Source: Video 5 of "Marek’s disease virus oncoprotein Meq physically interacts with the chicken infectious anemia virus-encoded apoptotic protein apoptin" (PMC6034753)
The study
The authors test whether Meq and apoptin interact, and use live imaging of DF-1 cells (an immortalized chicken embryo fibroblast line) to follow apoptosis after transfection with Meq, apoptin, both or neither.

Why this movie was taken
It is one of the controls for the apoptosis assay, called the 'caspase 3/7 positive control'. The paper does not define it further; presumably it is cells given the caspase 3/7 reagent without the test plasmids. Grey is phase contrast; green objects are the caspase 3/7 reagent signal, counted as apoptotic cells. Single field, IncuCyte ZOOM, 10x objective, one image every 2 h. The printed clock runs from day 0, 0:00 to day 3, 20:00 (92 h); cells were seeded the day before the reagent was added. Scale bar 300 µm; printed field 1.70 x 1.27 mm.

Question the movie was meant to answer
How do the number of green objects and the cell layer change over time in this control?

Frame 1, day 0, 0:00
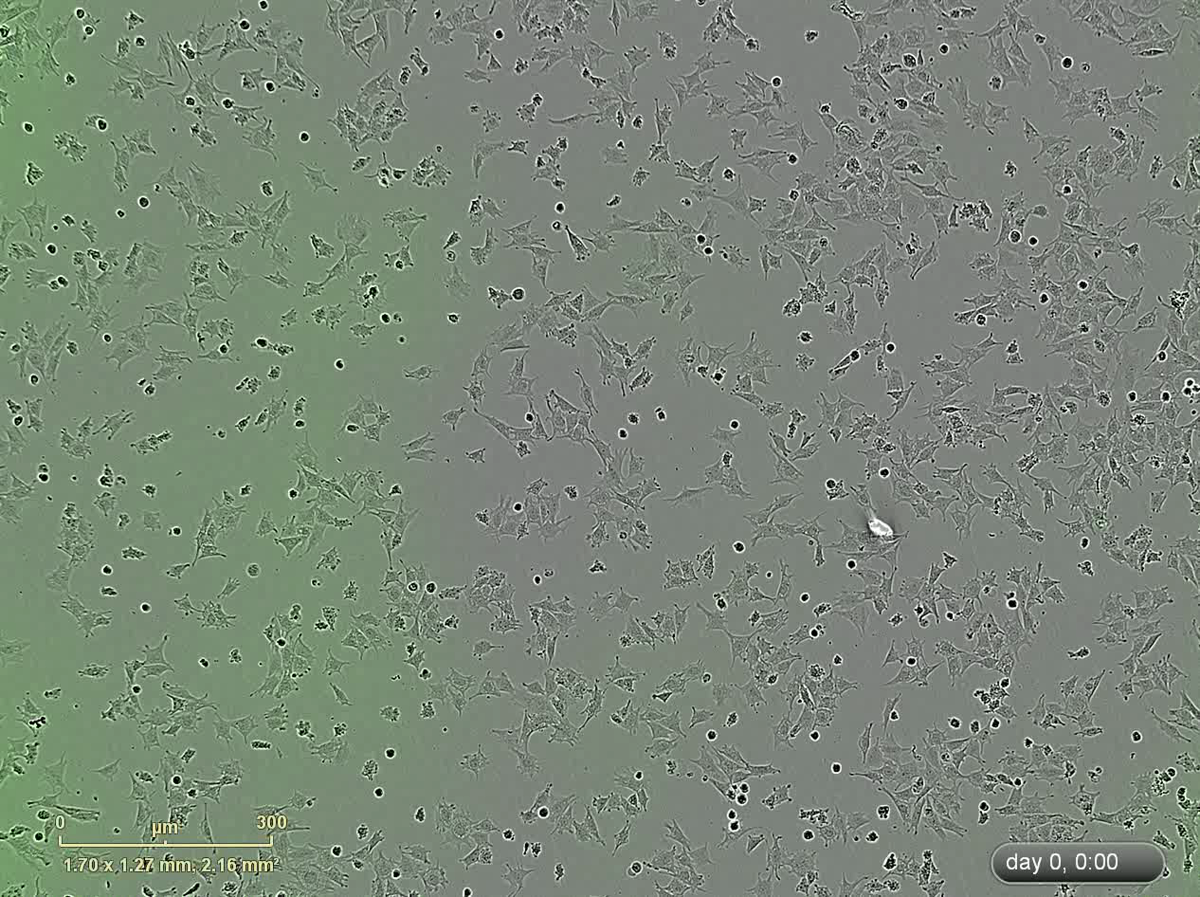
DF-1 chicken fibroblasts live attached to the dish: they spread on focal adhesions and actin, crawl, divide, and as an immortalized line should keep filling the surface until contacts and nutrients limit them. Each also carries inactive executioner caspases 3 and 7. Once an apoptotic pathway activates these, they cut many cell proteins, so the cell shrinks, blebs and detaches. Reagents of this type usually carry a caspase-cleavable DEVD peptide on a DNA dye; cleavage frees the dye to light up the nucleus. This control probably asks how much caspase activity arises without Meq or apoptin, as the layer grows and ages.

At the start the layer is sparse and looks recently seeded. Many cells are flat and angular with pointed protrusions, singly or in small islands separated by bare substrate, so they have adhered and have room to divide. Others are compact and ragged-edged, perhaps incompletely spread or stressed. The scattered round, refractile cells could be mitotic, unattached or dying; shape alone cannot decide. I see no nucleus-sized caspase 3/7 signal: the reagent channel shows only a smooth haze crossing cells and bare substrate alike. A similar haze lies across the study's negative control, so it is probably background. The frames do not show whether the reagent is in the dish yet, so a dark channel does not prove that caspases are idle.

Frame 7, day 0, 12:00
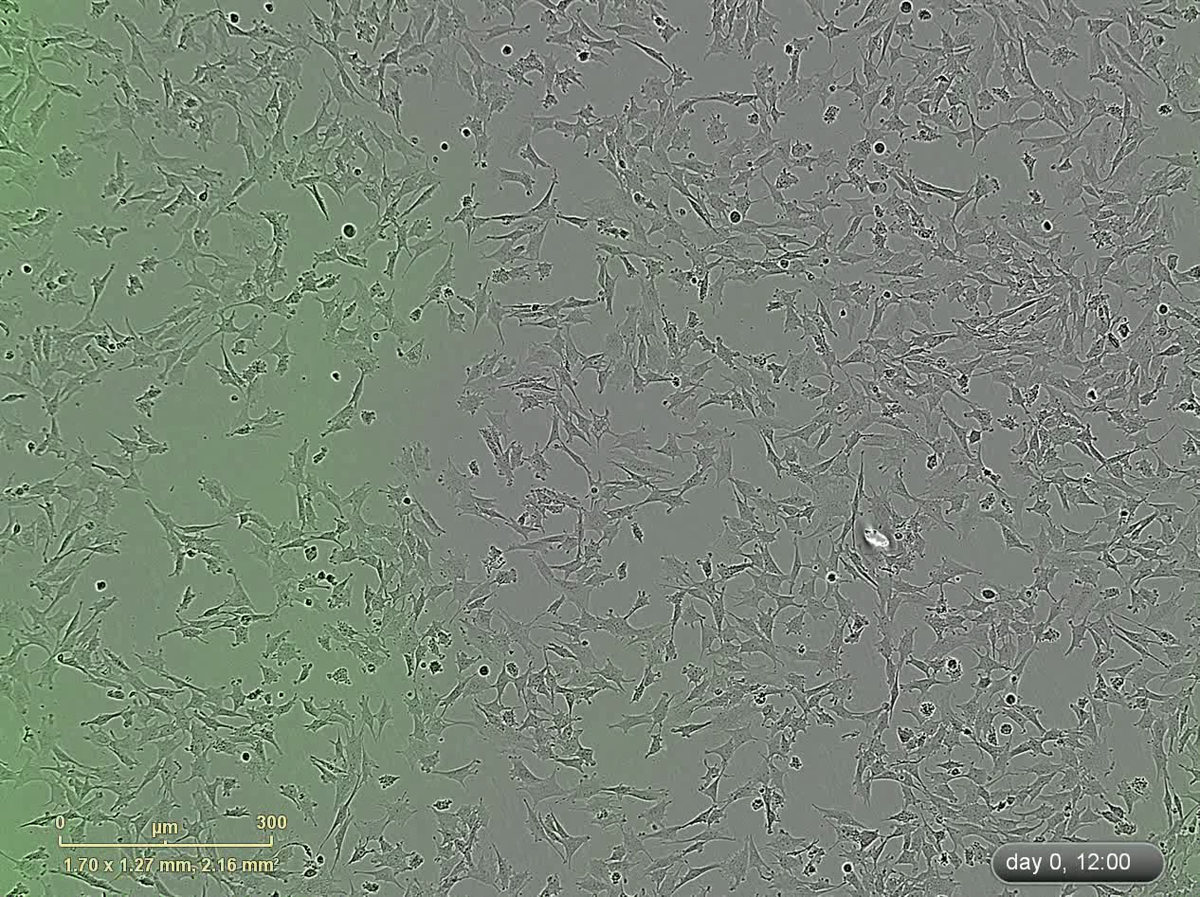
The fibroblasts are settling in and colonizing the dish. Over 12 h they change from compact, angular islands to longer, spindle-shaped cells. The first clear spindles appear by about 4-6 h, and the shift continues gradually. Actin-driven protrusion at the front and contraction at the rear probably power this, letting cells crawl into bare substrate. Where they are most crowded, neighbours now lie side by side in loose bundles, as fibroblasts commonly do when contact steers their movement.

The cells cover more of the surface and the bare area falls by nearly half, though gaps remain. Spreading and division probably both contribute: DF-1 cells make 1.1-1.3 doublings a day in other work, but only after a lag [PMC4053150], so spreading may dominate early, and 2 h sampling misses most mitoses. Round, refractile cells become much scarcer, so many were probably late attachers that spread, or loose cells that drifted away. Some ragged, compact cells persist. None carries a nucleus-sized caspase 3/7 signal, but until the reagent is seen to report a death this says little about caspases; the spreading itself is the better evidence that most cells are healthy.

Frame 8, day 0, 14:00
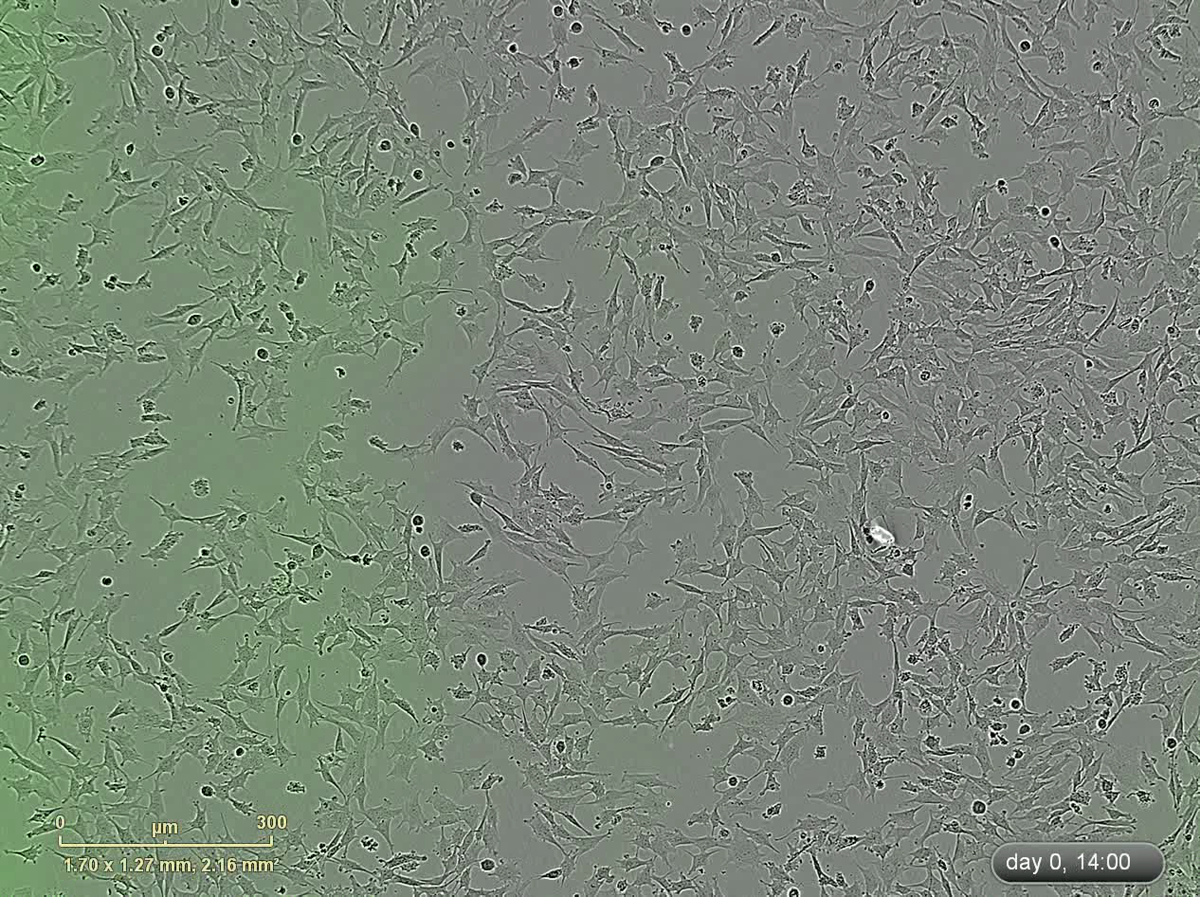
The fibroblasts keep crawling and rearranging within the open layer, with little net change in coverage over these 2 h. Individual cells shift and change shape enough that many can't be matched between frames, whereas the larger bare gaps persist. Some gaps now have smooth, concave borders, with thin cells stretched along them. Such arcs are typical where actomyosin tension pulls a cell edge inward between adhesions, so these cells are probably anchored at their ends and contractile. To one side of the gaps, spindle cells lie in more clearly parallel groups, extending the contact-guided alignment seen earlier.

Round, refractile cells still turn over, and one appears as a close pair of small round bodies in a space where none stood before. This could be a cell finishing division or one fragmenting; a single frame can't decide. Neither it nor the ragged, compact cells show a distinct caspase 3/7 signal, but with no labelled cell yet anywhere, that cannot separate the two. The stable number of round cells and the unbroken spreading favour ordinary turnover.

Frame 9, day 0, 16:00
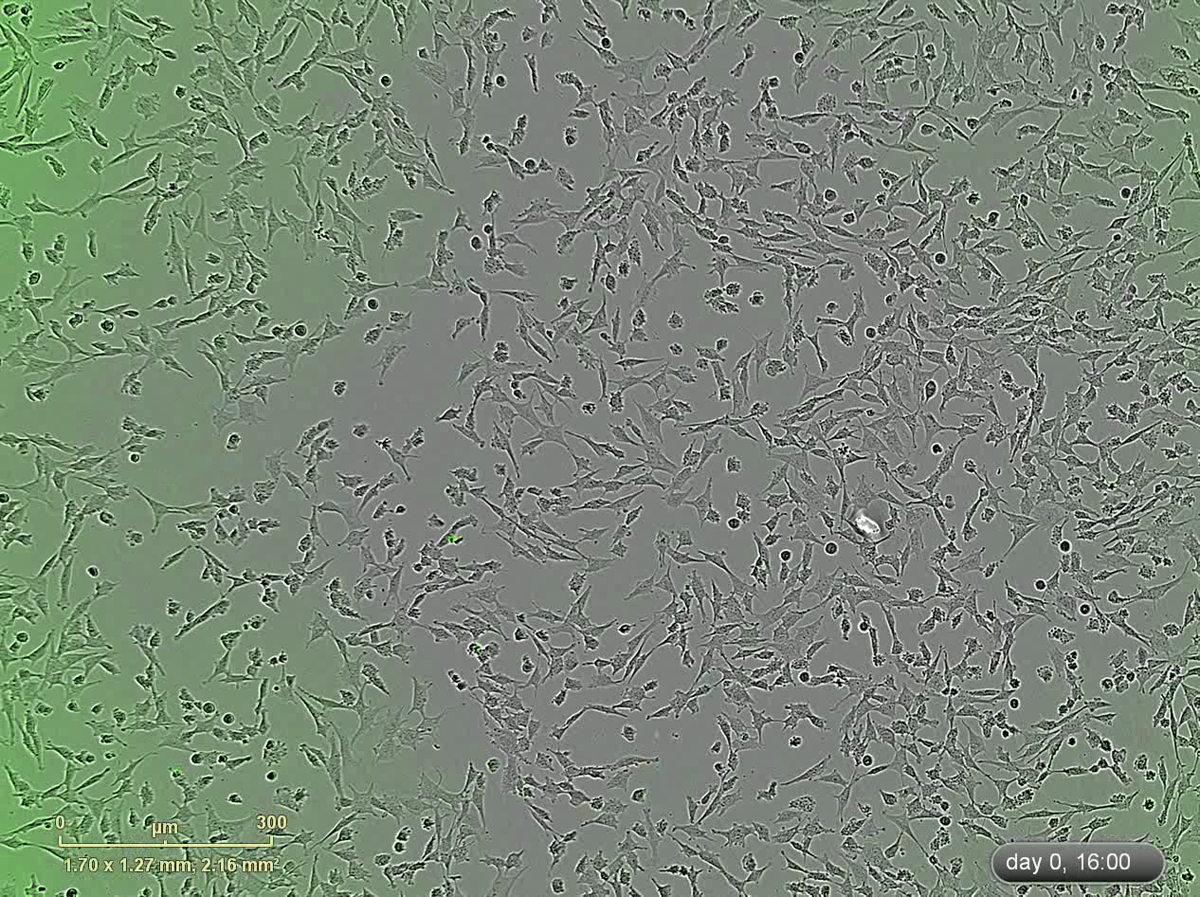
The fibroblasts abruptly reverse course: within 2 h, cells throughout the field pull in their protrusions, many become compact, ragged or round, and the bare area grows by about a third. Actomyosin contraction and loosened adhesions probably drive this; in other cells, partial loss of adhesion is enough to trigger actomyosin-dependent rounding [PMC10165398]. Some spindle and flat, star-shaped cells stay spread, so the response is uneven rather than a complete collapse.

Such a sudden, field-wide change suggests a shared trigger. Cells in the study's negative control retract at the same time, so neither apoptosis nor the reagent is needed; cooling, handling or a medium change is likelier. The diffuse reagent-channel background also changes in this one step, here and in the study's transfected wells but not in the negative control. The caspase 3/7 reagent was therefore probably added in this interval, although the frames do not show it.

The first caspase 3/7 signals also appear: about three small, faint spots on compact cells. These cells have probably activated executioner caspases, but their timing may mark the reagent's arrival rather than the start of death. Most contracted cells remain unlabelled and may be retracting from a stress that they can survive.

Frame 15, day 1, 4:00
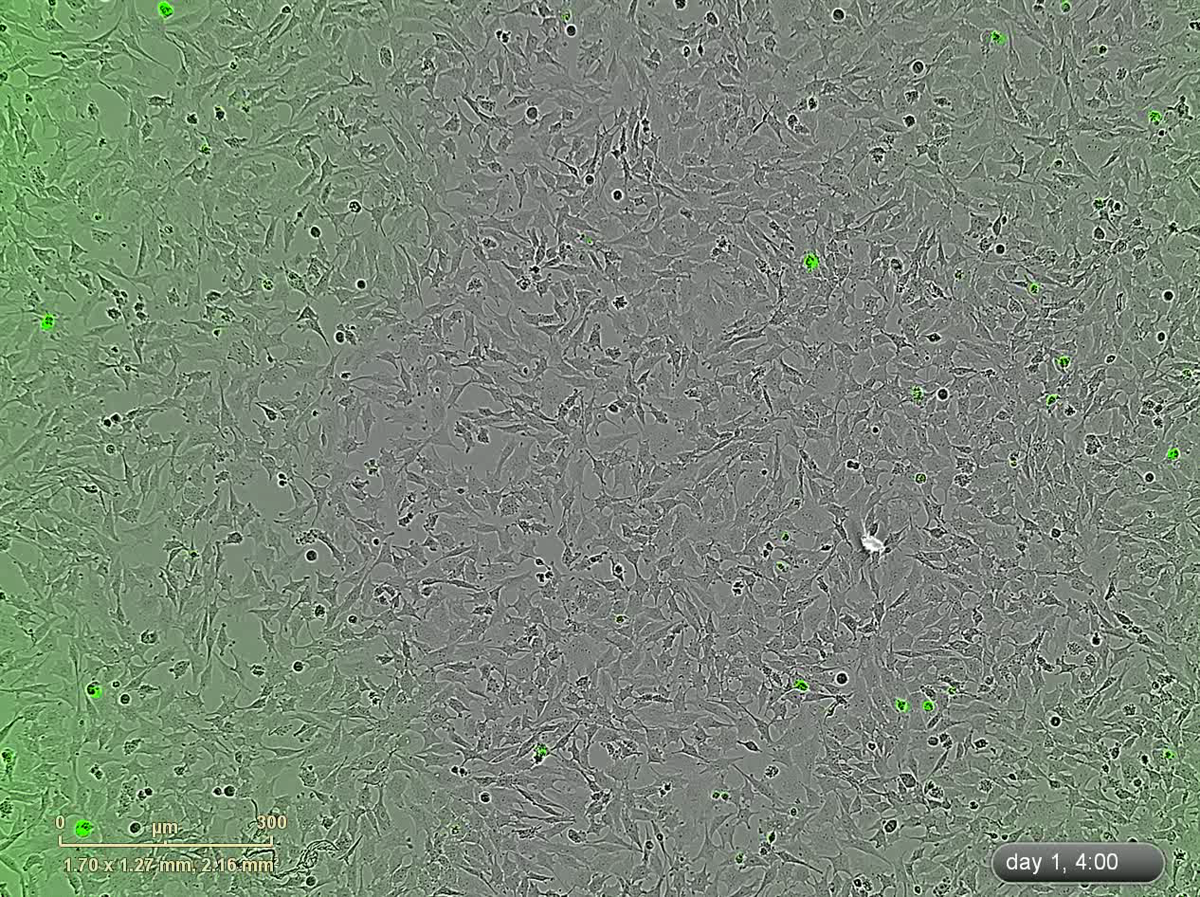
The fibroblasts recover from the contraction and nearly close the layer, while a small minority activate executioner caspases. Within 2 h of the retraction most cells have flattened again, thin and broad, and over the next 10 h they fill the large gaps until only small bare patches remain. Re-spreading explains the fast start; division, with cells still crawling, probably adds the rest, though 2 h sampling rarely resolves a mitosis. The quick, nearly complete recovery fits a brief disturbance such as handling, cooling or a medium change better than a strong apoptosis inducer, although a slow or weak one remains possible.

Caspase 3/7 signals rise from a few to roughly two dozen, mostly on compact or rounded cells scattered among healthy-looking neighbours. If the reagent arrived with the disturbance, part of this rise is simply labelled cells accumulating from a zero start. About half of the bright cells can be found again near the same place 2 h later; the rest dim, drift or detach, so the count shows recent apoptosis more than its running total. Many round cells remain unlabelled; some may be dividing.

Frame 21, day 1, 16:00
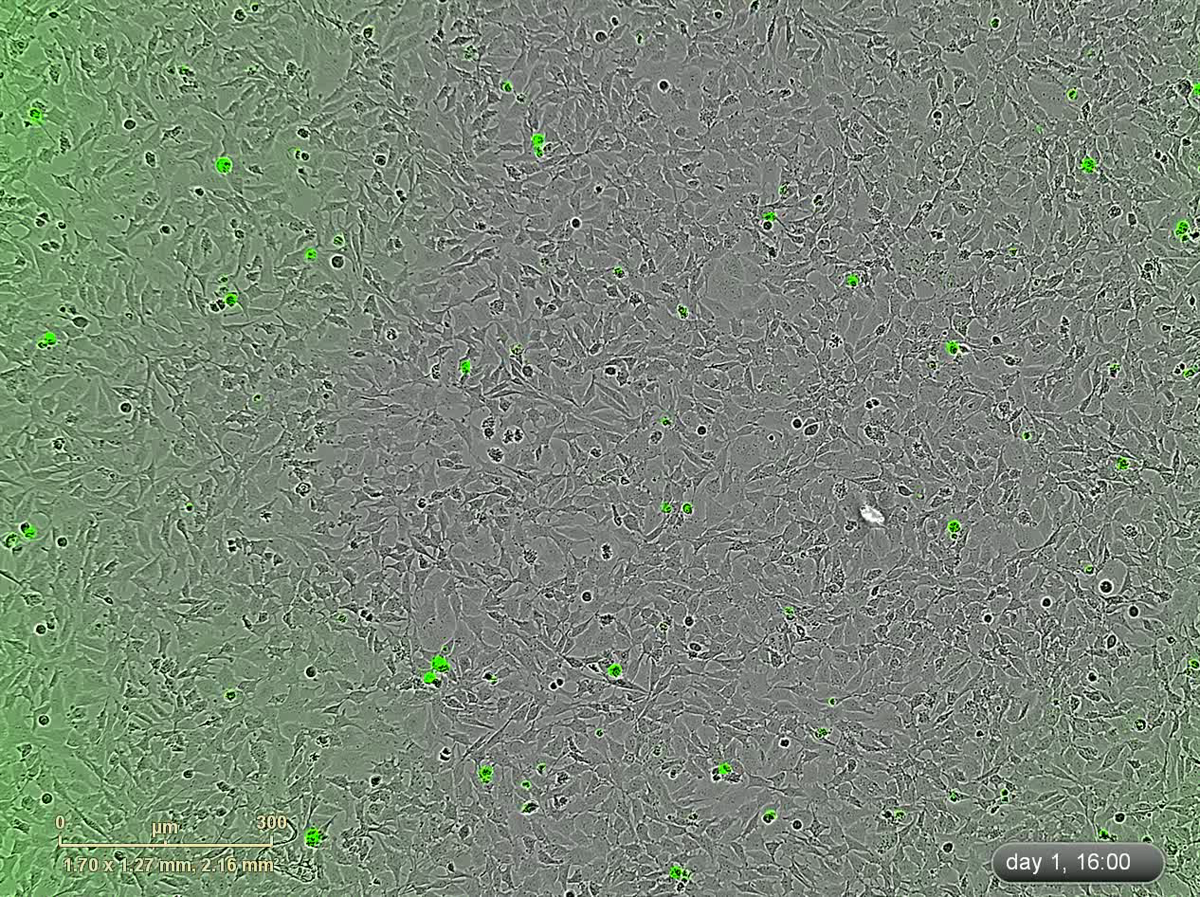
The fibroblasts finish closing the layer and settle into near-confluence while apoptosis continues in a small minority. Over 12 h the remaining bare patches fill gradually, and many long spindles give way to shorter, broader cells fitted against their neighbours. Crowding probably drives this shape change by leaving each cell less free edge for protrusion. Division probably supplies the extra cells, and some round, unlabelled cells may be mitotic.

Caspase 3/7-positive cells roughly double, from about 25 to about 55 when dim ones are included; the clearly bright ones go from about 16 to 36. They are scattered singly or in small groups, mostly compact or rounded, and the layer closes around them. More cells are present too, and labelled ones now linger: about three quarters of the bright cells are found again 2 h later and several stay 4-6 h. The rise therefore need not mean that each cell is at greater risk. No second field-wide retraction appears, which argues further against a strong inducer.

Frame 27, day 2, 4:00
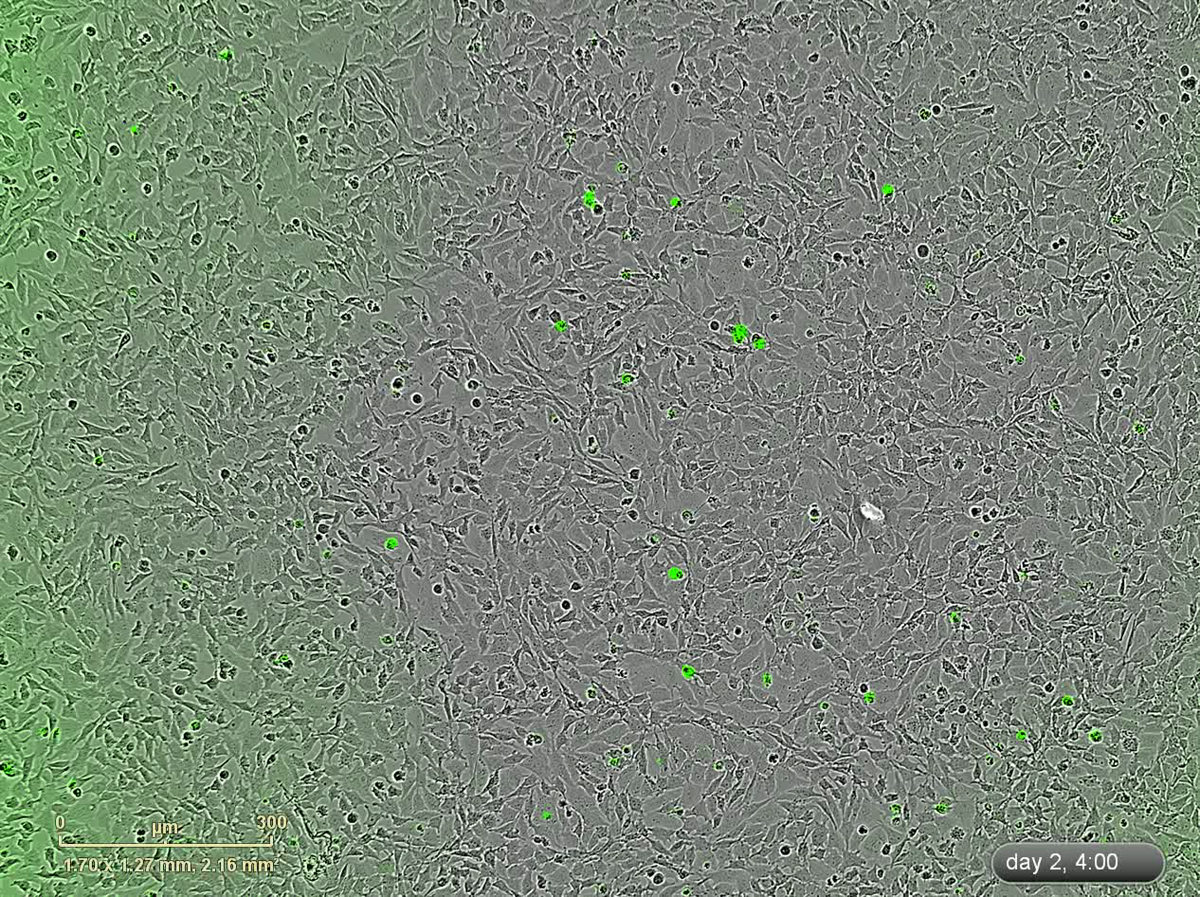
The fibroblasts now hold a nearly closed layer in which loss of dying cells is balanced or outpaced by spreading and probably division. Over 12 h, caspase 3/7-positive cells level off, at about 55-60 including dim ones, of which some 30-40 are clearly bright. The doubling in my last note therefore did not continue, which argues further against a slowly acting strong inducer.

This steady count hides turnover. Most bright cells from the start, including a conspicuous cluster, are no longer recognizable at their sites, while new ones appear elsewhere. A single dying cell is not fleeting, though: more than four in five bright cells are still found 2 h later, and a number stay for 4-8 h while dimming. They probably lose signal as they break up, or detach. No lasting holes open, so neighbours probably spread into vacated space.

Living cells keep rearranging, and small groups of slender cells lie parallel in places, as crowded fibroblasts commonly do through contact guidance. Crowding has evidently not stopped movement. Many round cells remain unlabelled; some may be dividing, but phase contrast alone cannot show whether proliferation is slowing.

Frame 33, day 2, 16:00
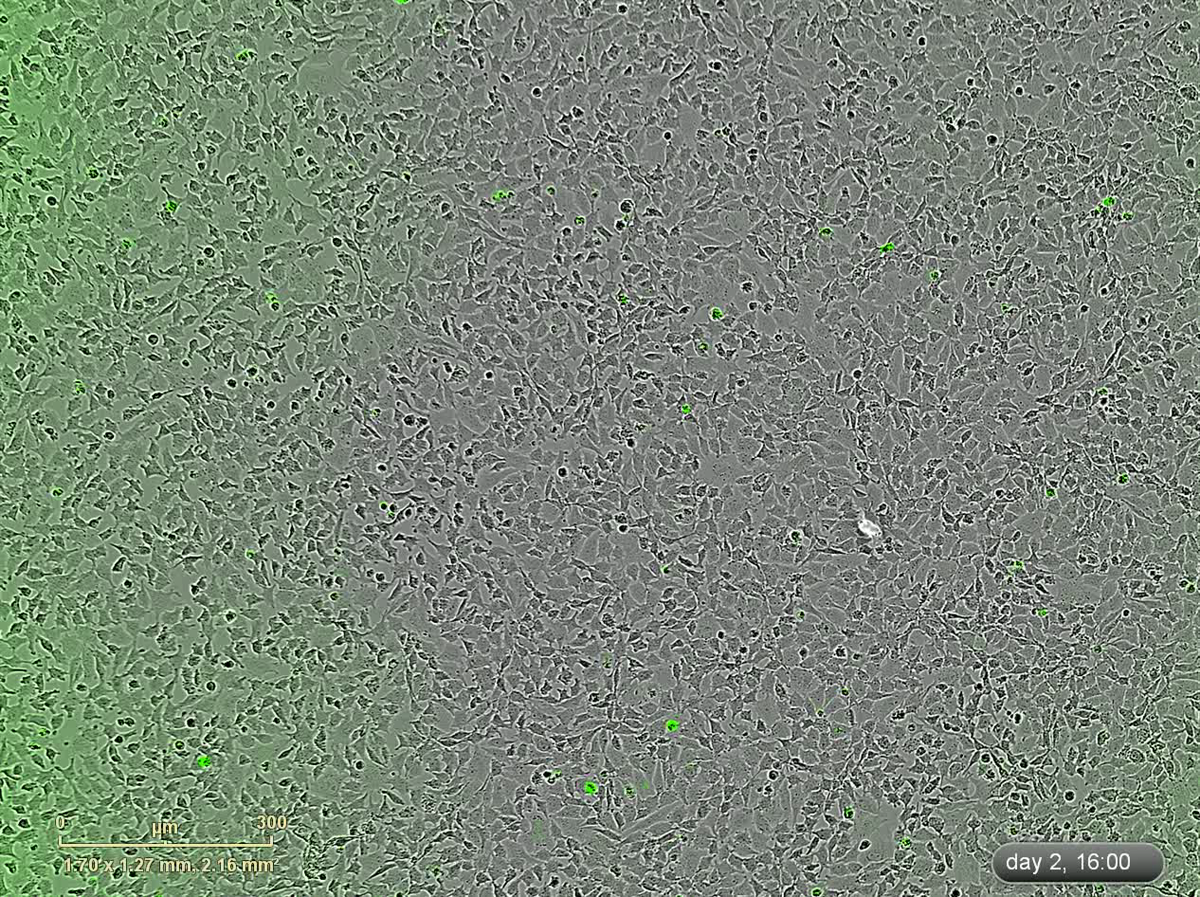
The fibroblasts become more compact while apoptosis declines. Over 12 h, long spindles and their parallel bundles gradually give way to shorter, angular cells, especially over the last 4-6 h. Continued division in limited space would do this, though partial retraction in an ageing culture could look similar; no large holes open, which is compatible with crowding. Rounded, haloed cells fluctuate without a clear trend, so they do not tell whether division is slowing.

Caspase 3/7-positive cells peak at just over sixty early in the interval and fall to about forty; the clearly bright ones fall from about 40 to 18, and the total labelled area by more than half. Fewer cells are probably entering apoptosis. The loss of brightness is less certain evidence: in the study's apoptin well the brightest signals later fade while the count stays high, so reagent depletion or bleaching may contribute.

One cell appears bright within a single 2 h step, then dims near the same place over about 6 h. Probably caspases free the dye quickly, then the nucleus breaks up and its dye-bound DNA disperses or degrades. A bright cluster stays for at least 8 h while shrinking, so some dying cells or their remains persist long after activation.

